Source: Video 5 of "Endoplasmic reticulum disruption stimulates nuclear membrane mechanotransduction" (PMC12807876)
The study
The authors build fluorescent sensors for tension in the inner nuclear membrane and use them in cultured human U2OS cells and other settings. They ask how the endoplasmic reticulum (ER), which is continuous with the nuclear membrane, affects that tension.

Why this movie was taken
It shows one sensor version, ALPIN2, in living U2OS cells given a hypo-osmotic treatment (medium diluted with water plus calcium, a drop of 270 mOsm from about 341 mOsm). ALPIN2 carries both lipid-packing (ALPS) motifs of ARFGAP1, which can insert into gaps between lipids in stretched or curved membranes, fused to mKate2 and three nuclear-localization signals. Left panel, green: eGFP-SEC61B, an ER membrane marker. Right panel, red: ALPIN2, same field. Single confocal midplane slice; 16 frames, clock (mm:ss) from 00:00 to 15:00, so about 1 min apart. Scale bar 20 µm. Whether the first frame is just before or just after dilution is not stated for this file.

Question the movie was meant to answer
Where is the sensor in the cell, and do its distribution and the shape of the ER change over time under hypo-osmotic treatment?

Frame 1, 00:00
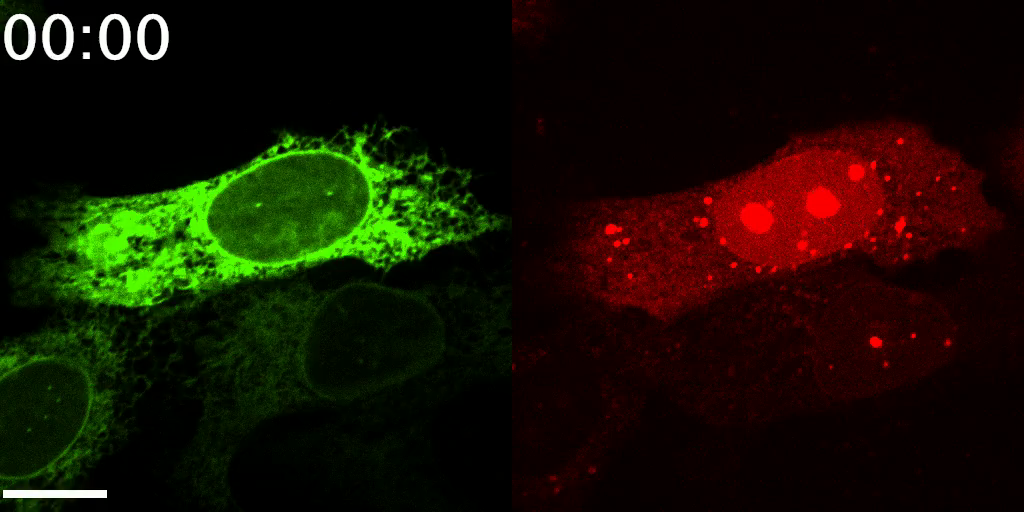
The ER and nuclear envelope of this U2OS cell form one continuous membrane: the outer nuclear membrane extends into ER tubules and sheets and joins the inner membrane at nuclear pores. Water entering after dilution should swell the cytoplasm and nucleus. The inner membrane can then stretch, unless slack, or lipid drawn from the ER, relieves the tension. ALPIN2 tests this: import through the pores gives its ALPS motifs access to the inner membrane, where they should insert if lipid packing loosens.

At 00:00 the ER looks intact, with SEC61B marking a smooth, continuous rim around an oval nucleus, dense membrane beside it and a fine tubular network toward the cell edge. Neither vesiculation nor gross swelling is evident, so if dilution has already happened, it has not yet visibly reshaped the ER.

ALPIN2 is mostly soluble in the nucleoplasm and concentrated in a few large bodies, probably nucleoli, which often retain proteins with basic localization signals. It shows no clear rim at the envelope, so little of it appears bound there. A weaker cytoplasmic pool and scattered puncta remain outside the nucleus; the puncta could be lipid droplets, vesicles or aggregates. A neighbour expresses much less of both proteins but has a similar nuclear focus.

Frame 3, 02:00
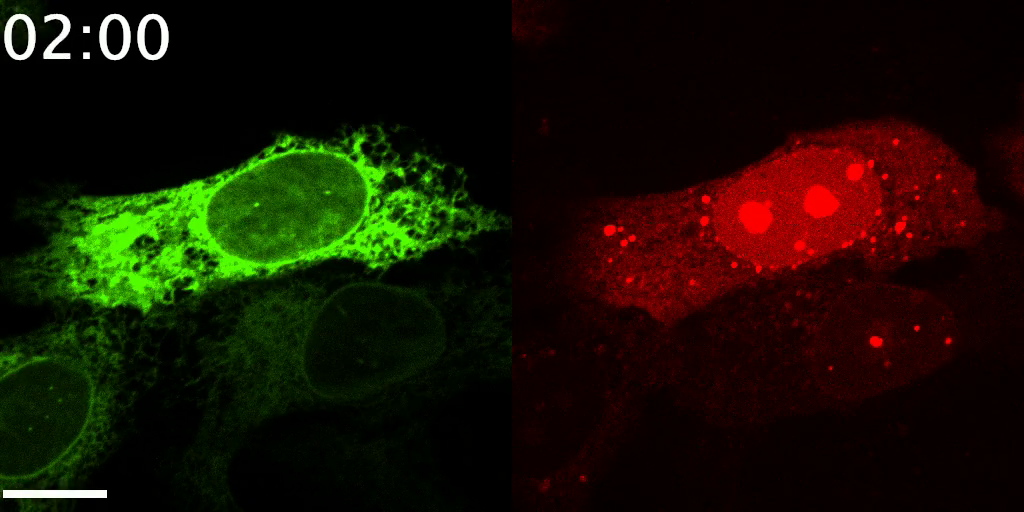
The ER remodels as it does in any living cell, while the nucleus and its envelope stay steady. Between 00:00 and 02:00 the SEC61B-marked network toward the cell's tapered end shifts to rounder, more open meshes, and gaps open and close within the dense membrane on the other side of the nucleus. ER tubules slide, fuse and retract within seconds to minutes, so changes of this size need no osmotic cause, and small focus drift could add to them. The tubules still join into one network.

The SEC61B rim encloses the same area to within about 1%, so the nucleus gives no sign of swelling. ALPIN2 brightens by about 8% in the nucleoplasm, but the cytoplasm brightens at least as much. Their ratio therefore does not rise, which argues against further import and favours a slight focus change. The sensor forms no rim and stays soluble and in the probable nucleoli. Nothing here shows that dilution has reached the cell: the inner membrane appears unloaded, although a small bound fraction could hide in the large soluble pool.

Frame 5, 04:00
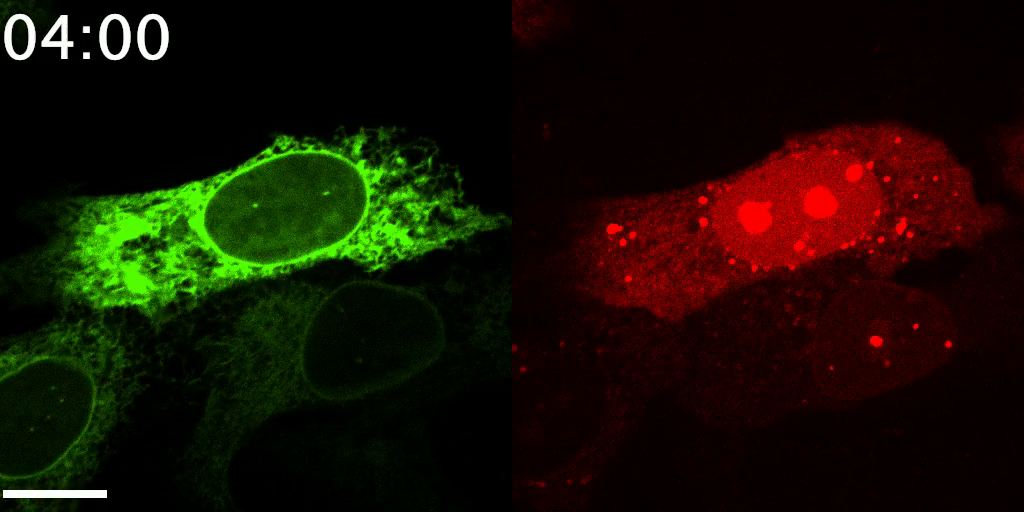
The ER keeps rearranging while the nucleus and its envelope stay unchanged, again with no clear osmotic response. SEC61B-marked membrane in the dense region beside the nucleus is concentrated in two patches, both already present at 00:00, which sharpen again after loosening slightly at 02:00. At the tapered end the rounded meshes give way to thicker, blurrier strands. Tubules and sheets that exchange membrane would produce such reversible changes, and a slight focus drift would blur the strands. The network remains continuous.

The area inside the SEC61B rim changes by only about 1-2%, too little to call swelling. The faint SEC61B mottling inside the nucleus fades, probably because membrane above or below the nucleus moves out of focus. Two bright SEC61B spots inside it persist, probably envelope infoldings that could provide slack. ALPIN2 still forms no rim and remains in the nucleoplasm and probable nucleoli. The ER can therefore change shape without recruiting the sensor, so ER motion alone is not a sign of membrane tension.

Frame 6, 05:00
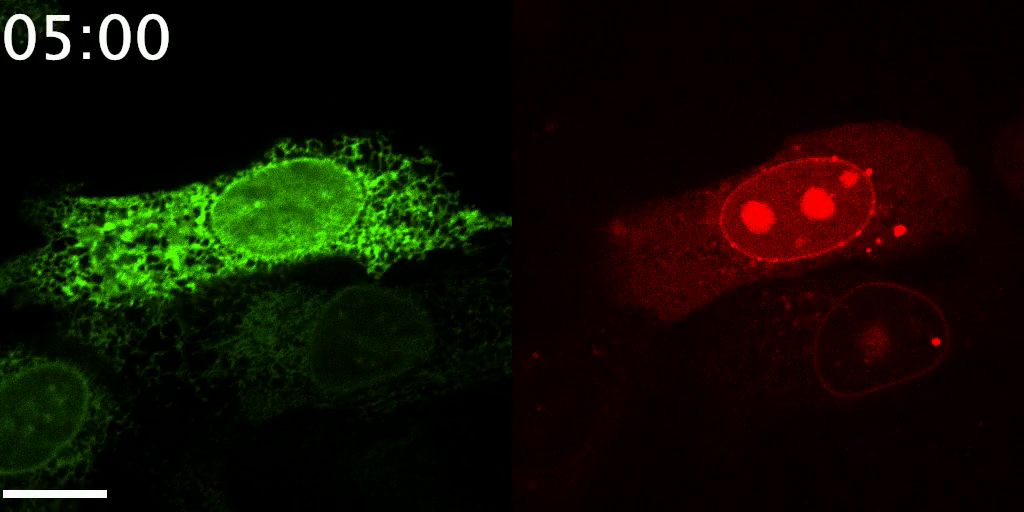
ALPIN2 has abruptly moved onto the nuclear envelope. Within one minute it forms a thin, sharp rim around both the bright nucleus and its dimmer neighbour, where the rim is about twice as bright as the nucleoplasm. The soluble pool probably supplied this rim, its ALPS motifs inserting where stretch has loosened lipid packing in the inner membrane. The nucleoplasm falls by about a third and the cytoplasm by about a fifth, as expected if entering water dilutes the soluble sensor while the membrane also removes some. The three large nuclear bodies remain for now.

Most cytoplasmic puncta disappear, the SEC61B rim weakens and mottled envelope signal covers the nucleus, so focus has shifted too. That could hide puncta and dim the sensor, but hardly explains new rims in two cells. The ER's compact patches have opened into a connected mesh with rounded gaps reaching the envelope, consistent with water expanding the cytosol.

Both nuclei look slightly smaller in this plane, so tension may be rising without in-plane growth, or the focus shift masks swelling. The sudden, shared response places the effective dilution between 04:00 and 05:00.

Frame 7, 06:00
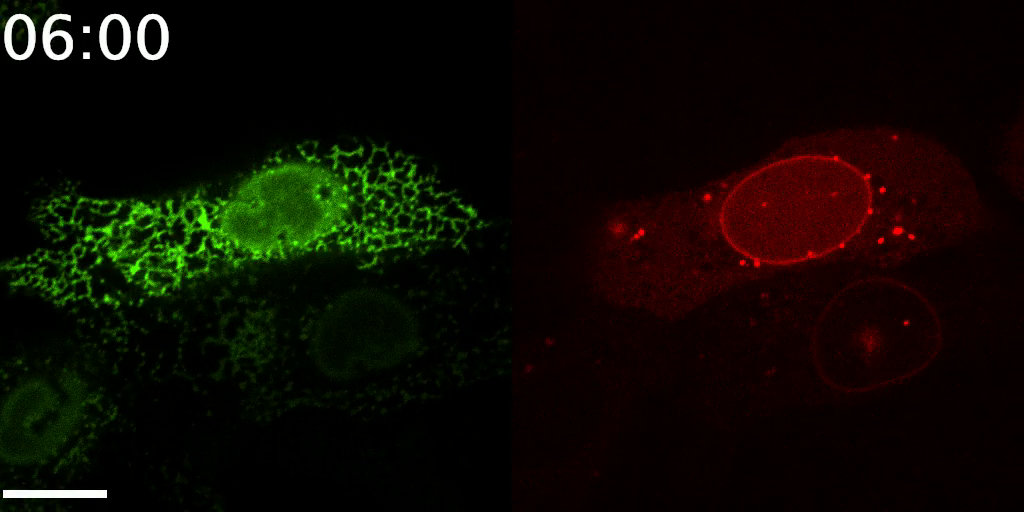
ALPIN2 accumulates further on the inner nuclear membrane relative to its soluble pool while its large nuclear bodies disperse. The bright cell's rim rises from about 1.4 to 1.8 times the nucleoplasm, because the nucleoplasm loses about another third of its signal while the rim falls little. The three bodies vanish, leaving only small spots. Release from nucleoli, as osmotic dilution weakens charge-based binding or the membrane competes for sensor, would explain this. The ALPIN2 outline keeps its size, so a change in height alone is less likely, though not excluded; the neighbour keeps a diffuse central focus. The released sensor does not brighten the nucleoplasm, probably because swelling and membrane binding take it up.

The ER has coarsened sharply into thick strands around large polygonal gaps, as expected if swollen cytosol spreads the network and tubules dilate or merge. It remains largely connected in the bright cell, but in both dimmer neighbours much of it is now separate dots and short pieces, as if the network were breaking into vesicles.

SEC61B shows a smaller, rimless, indented nuclear profile inside the full-size ALPIN2 oval, so the channels probably sample different heights; the nucleus has not necessarily shrunk.

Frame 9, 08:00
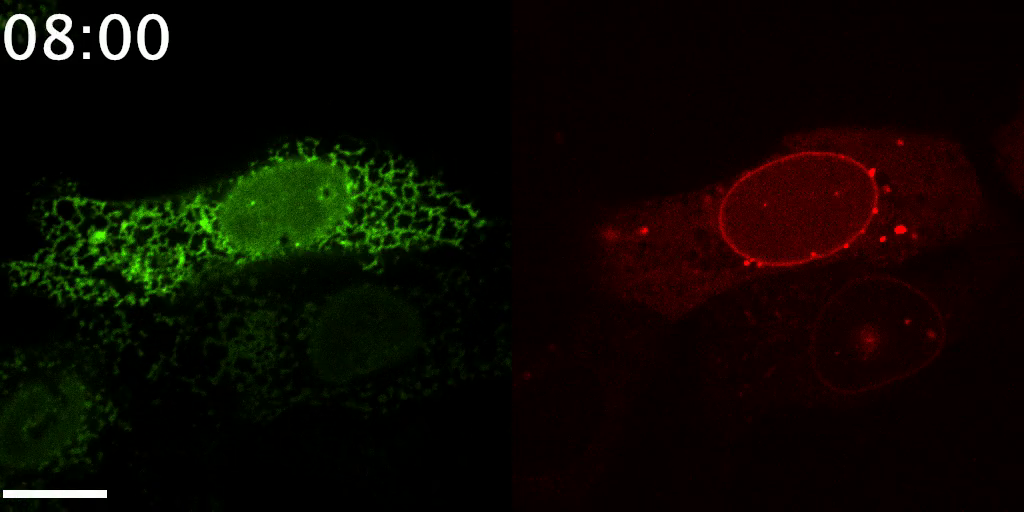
The nucleus is swelling in this plane. The area inside the bright cell's ALPIN2 rim grows by about 11% between 06:00 and 08:00, from roughly 440 to 490 µm², and the neighbour's by about 6%, while the outline lengthens by only about 5%. The indentation in the SEC61B-marked envelope shrinks by 07:00 and is nearly gone by 08:00, leaving a fuller oval, although the lower neighbour's nucleus still carries a deep groove. Unfolding would let a nucleus gain volume before its membrane must stretch further, though a change in height could also enlarge the section.

ALPIN2 stays on the inner membrane as a sharp, continuous rim, so lipid packing there probably remains loosened. Its contrast reaches about 2.2 times the nucleoplasm because the soluble pool dims further while the rim stays nearly constant. The bright cell's large nuclear bodies have not returned; the neighbour keeps its focus and a slowly weakening rim.

The ER does not coarsen further: its strands look thinner, with bright knots and rounded gaps between them. It still appears largely connected in this cell, so a membrane route to the envelope probably persists, while the neighbours' ER remains partly broken into dots and small rings.

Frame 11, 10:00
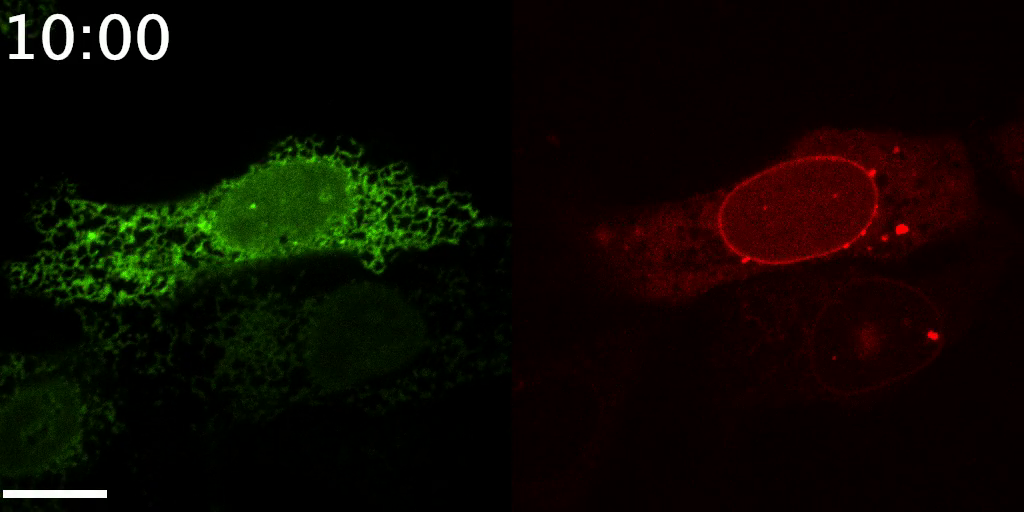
The nucleus stops swelling and begins to shrink, and ALPIN2 starts to lose its hold on the inner membrane. The area inside the bright cell's rim falls by about 5% between 08:00 and 10:00, mostly after 09:00. Rim contrast drops from about 2.2 to 2.0 times the nucleoplasm, while the nucleoplasm itself brightens by about a tenth. Bleaching would dim both, so part of the change is probably sensor returning to solution and concentrating as water leaves. Volume recovery or lipid supply from the ER could be easing tension, and a slow change in height may contribute. The neighbour's rim fades too.

The hollow SEC61B ring within the bright nucleus closes toward a compact spot, with a small ALPIN2 spot inside. An infolding therefore persists there; it has narrowed, or the plane now cuts a narrower part. The groove in the lower neighbour's nucleus largely disappears, by unfolding or by leaving the plane.

The ER remains a connected network in the bright cell, with finer, more crowded strands on the tapered side. In the dim neighbours, dotted membrane partly rejoins into a fine mesh, arguing against lasting fragmentation. The ALPIN2 spot at one neighbour's nuclear edge brightens in place, probably as it comes into focus.

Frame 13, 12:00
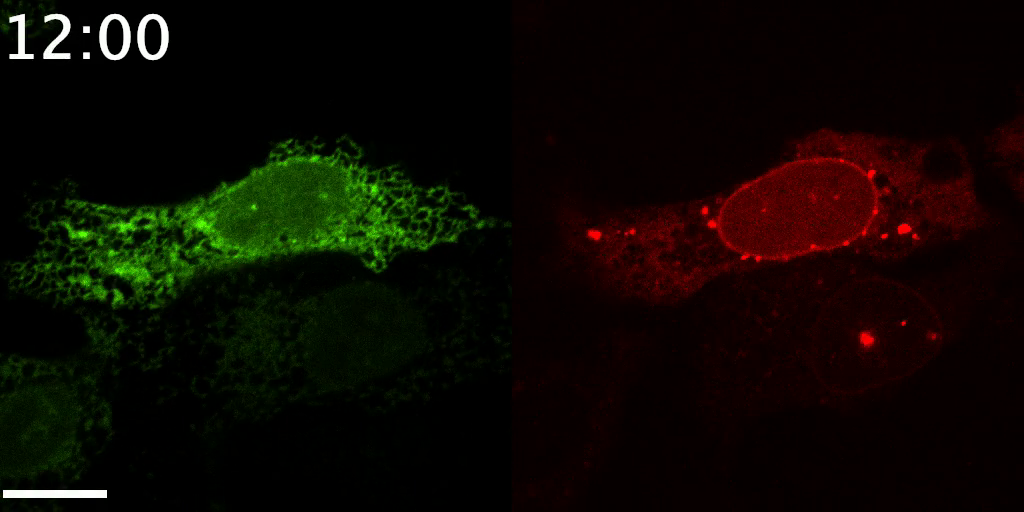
The nucleus keeps shrinking and ALPIN2 keeps leaving its membrane, although a rim persists about seven minutes after it first formed. The bright nucleus loses about another 7% of its area in this plane, mainly by narrowing from about 19 to 17.6 µm. Rim contrast falls from about 2.0 to 1.6 times the nucleoplasm while the nucleoplasm brightens by nearly a fifth. That opposite movement argues against bleaching alone and fits partial release as tension eases, probably with water leaving the cell. The neighbour's rim is fainter too.

The imaged height probably also shifts at 11:00. ALPIN2 puncta appear together beside the nucleus and at both ends of the cell, some where there was only haze, and the neighbour's blurred nuclear focus becomes compact as its edge spot dims. This shift may contribute to the smaller section, but the shrinkage began before it.

The ER remains a connected network, with denser membrane near the nucleus and in the region opposite the tapered end. A round, sensor-free space about 7 µm across opens into view near the tapered end, possibly a swollen vacuole, but it too may have entered with the new plane.

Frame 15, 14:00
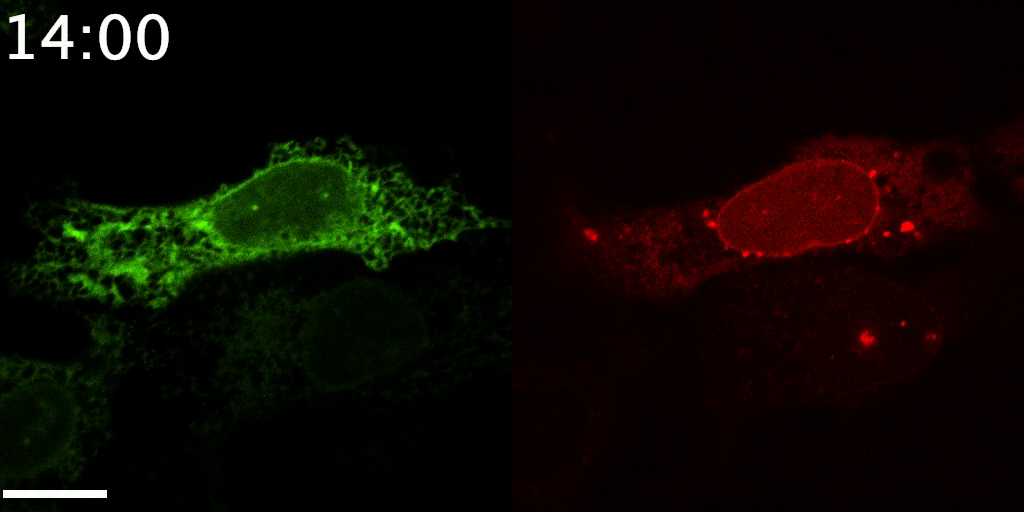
The nucleus continues to narrow and more ALPIN2 is lost from its membrane, nine minutes after recruitment. The bright cell's nuclear area falls by about another 5% and its width to about 16.6 µm, while its length hardly changes. The rim remains continuous but drops from about 1.6 to 1.4 times the nucleoplasm; the nucleoplasm keeps its brightness, so uniform bleaching does not explain the loss. Tension and lipid-packing defects are therefore probably declining as the nucleus loses volume. The neighbour's weak rim also fades but is still present, with its central focus bright.

By 14:00 the SEC61B rim is sharper, the nuclear interior darker, and the ER beside it has thicker strands. Cytoplasmic ALPIN2 and several puncta dim over the same interval. A shrinking, flattening cell would move a fixed plane to a different level of the nucleus, so this is likelier than a second osmotic response. The ER still forms a connected network.

The two SEC61B spots inside the nucleus coincide with small ALPIN2 spots, supporting envelope infoldings. Sensor there may reflect their curvature as much as tension, and their persistence suggests that not all membrane slack has been used.

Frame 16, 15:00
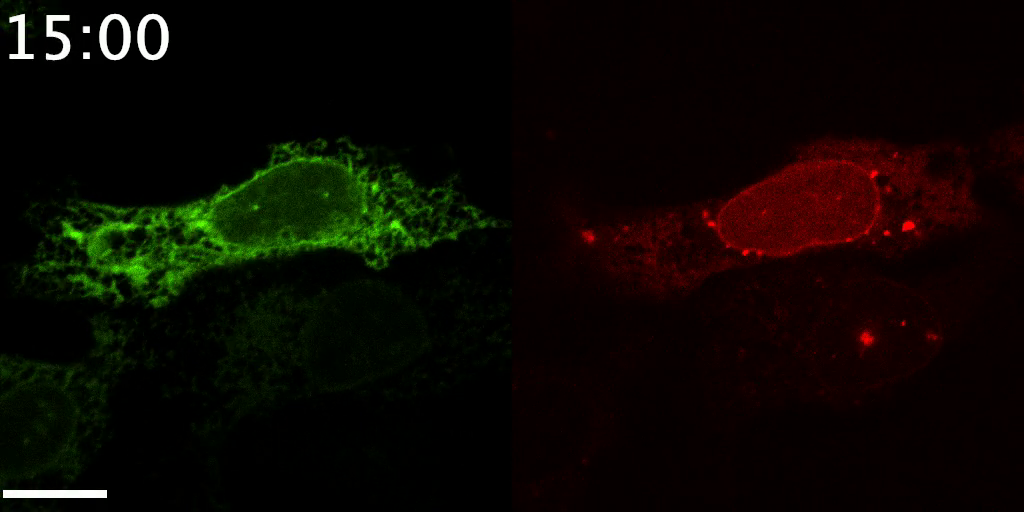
The nuclear envelope ends the movie only partly loaded with ALPIN2. About ten minutes after recruitment, a continuous inner-membrane rim still marks the bright nucleus, but it stands only about 1.3 times above the nucleoplasm, so much of the sensor is soluble again. Some loosened packing probably remains, at a lower level than when the rim was strongest. The nucleus is now long and narrow, its area almost unchanged since 14:00 but about 17% below its 08:00 peak, as expected if water has left it. The neighbour's rim is very faint but still discernible.

The ER keeps remodelling locally without breaking up in the bright cell. On the side opposite the tapered end, SEC61B membrane thickens into a curved band around rounded gaps, probably tubules merging into or stacking as sheets around cytosol or organelles. A small SEC61B ring is also visible just inside the nuclear edge, probably an infolding cut across, which fits some membrane slack remaining.

Overall, ALPIN2 recruitment was abrupt and its release slow and incomplete, while the bright cell's coarsened ER stayed largely connected. This movie alone cannot show whether lipid supplied by the ER limited the tension.

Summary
The ER and the nuclear envelope form one continuous membrane, so ER membrane could supply slack when water swells the nucleus. From 00:00 to 04:00 the cell was probably still unshocked: ALPIN2 was soluble in the nucleoplasm and concentrated in large bodies, probably nucleoli, while SEC61B marked an ordinarily remodelling ER and a smooth nuclear rim of constant area. At 05:00, ALPIN2 moved onto the envelope in two cells, probably because its ALPS motifs inserted into loosened lipid packing. By 06:00, the bright cell's nuclear bodies had gone and its ER had coarsened into strands around wide polygonal gaps, while the dimmer neighbours' ER was partly broken into dots. Rim contrast peaked at 08:00-09:00, at about 2.2 times the nucleoplasm, as the nuclear section grew about 12% from its 05:00 size. It then fell to about 1.3 by 15:00, while the nucleoplasm brightened by about a third and the section shrank about 17%. Bleaching alone would not brighten the soluble pool, so the sensor was probably partly released as the nucleus lost volume and tension eased. Shifts in imaged height complicate all shape comparisons.

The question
The movie answers sensor location clearly and ER shape partly. ALPIN2 is nucleoplasmic with bright nuclear bodies and cytoplasmic puncta at 00:00–04:00, becomes a nuclear rim at 05:00, and keeps a rim of declining contrast through 15:00. The ER changes from a dense network to coarse, open meshes by 06:00–08:00, then partly regains density by 12:00–15:00. It stays largely connected in the bright cell, but fragments partly and then partly rejoins in the dimmer neighbours. Companion recordings with other sensors respond at the same clock time and their ER breaks up further into vesicles, so the bright cell here shows a milder form. In other cells, a much stronger dilution also turns the ER into vesicles (PMC11069511). The nuclear section recovers its pre-shock size but never clearly exceeds it, so stretch is inferred from the sensor. The movie cannot separate inner from outer membrane optically, measure tension, or show that the ER controls it. The first five minutes serve as a baseline, but there is no untreated control or ER perturbation here.

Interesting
First, the bright cell's large ALPIN2 bodies vanish by 06:00 and do not return, while the neighbour keeps its focus. They may be a reservoir released by ionic dilution. Confidence is moderate: the sensor's nuclear outline keeps its size as they go, and similar bodies largely disperse at the same time in the ALPIN1 companion movie. Z-stacks with a nucleolar marker and an ALPS-dead sensor would test it.

Second, cytoplasmic ALPIN2 remains a haze and forms no clear ER pattern, even while the envelope is labelled. ER membrane may be less tense or differently packed, or the cytoplasmic concentration may be too low. I am fairly confident of the pattern, not the cause; a version without localization signals would help distinguish these.

Third, two small ALPIN2 spots inside the nucleus coincide with SEC61B spots that are present before the response and again at the end; one opens into a hollow ring at 06:00–09:00. At the other site, ALPIN2 is already present at 00:00, before any rim, so curvature rather than tension may recruit it there. They are probably envelope infoldings, which in other cells can enclose a cytoplasmic core (PMC9243388), and could hold slack. Confidence is moderate; lamin staining, three-dimensional imaging and correlative electron microscopy would test this.

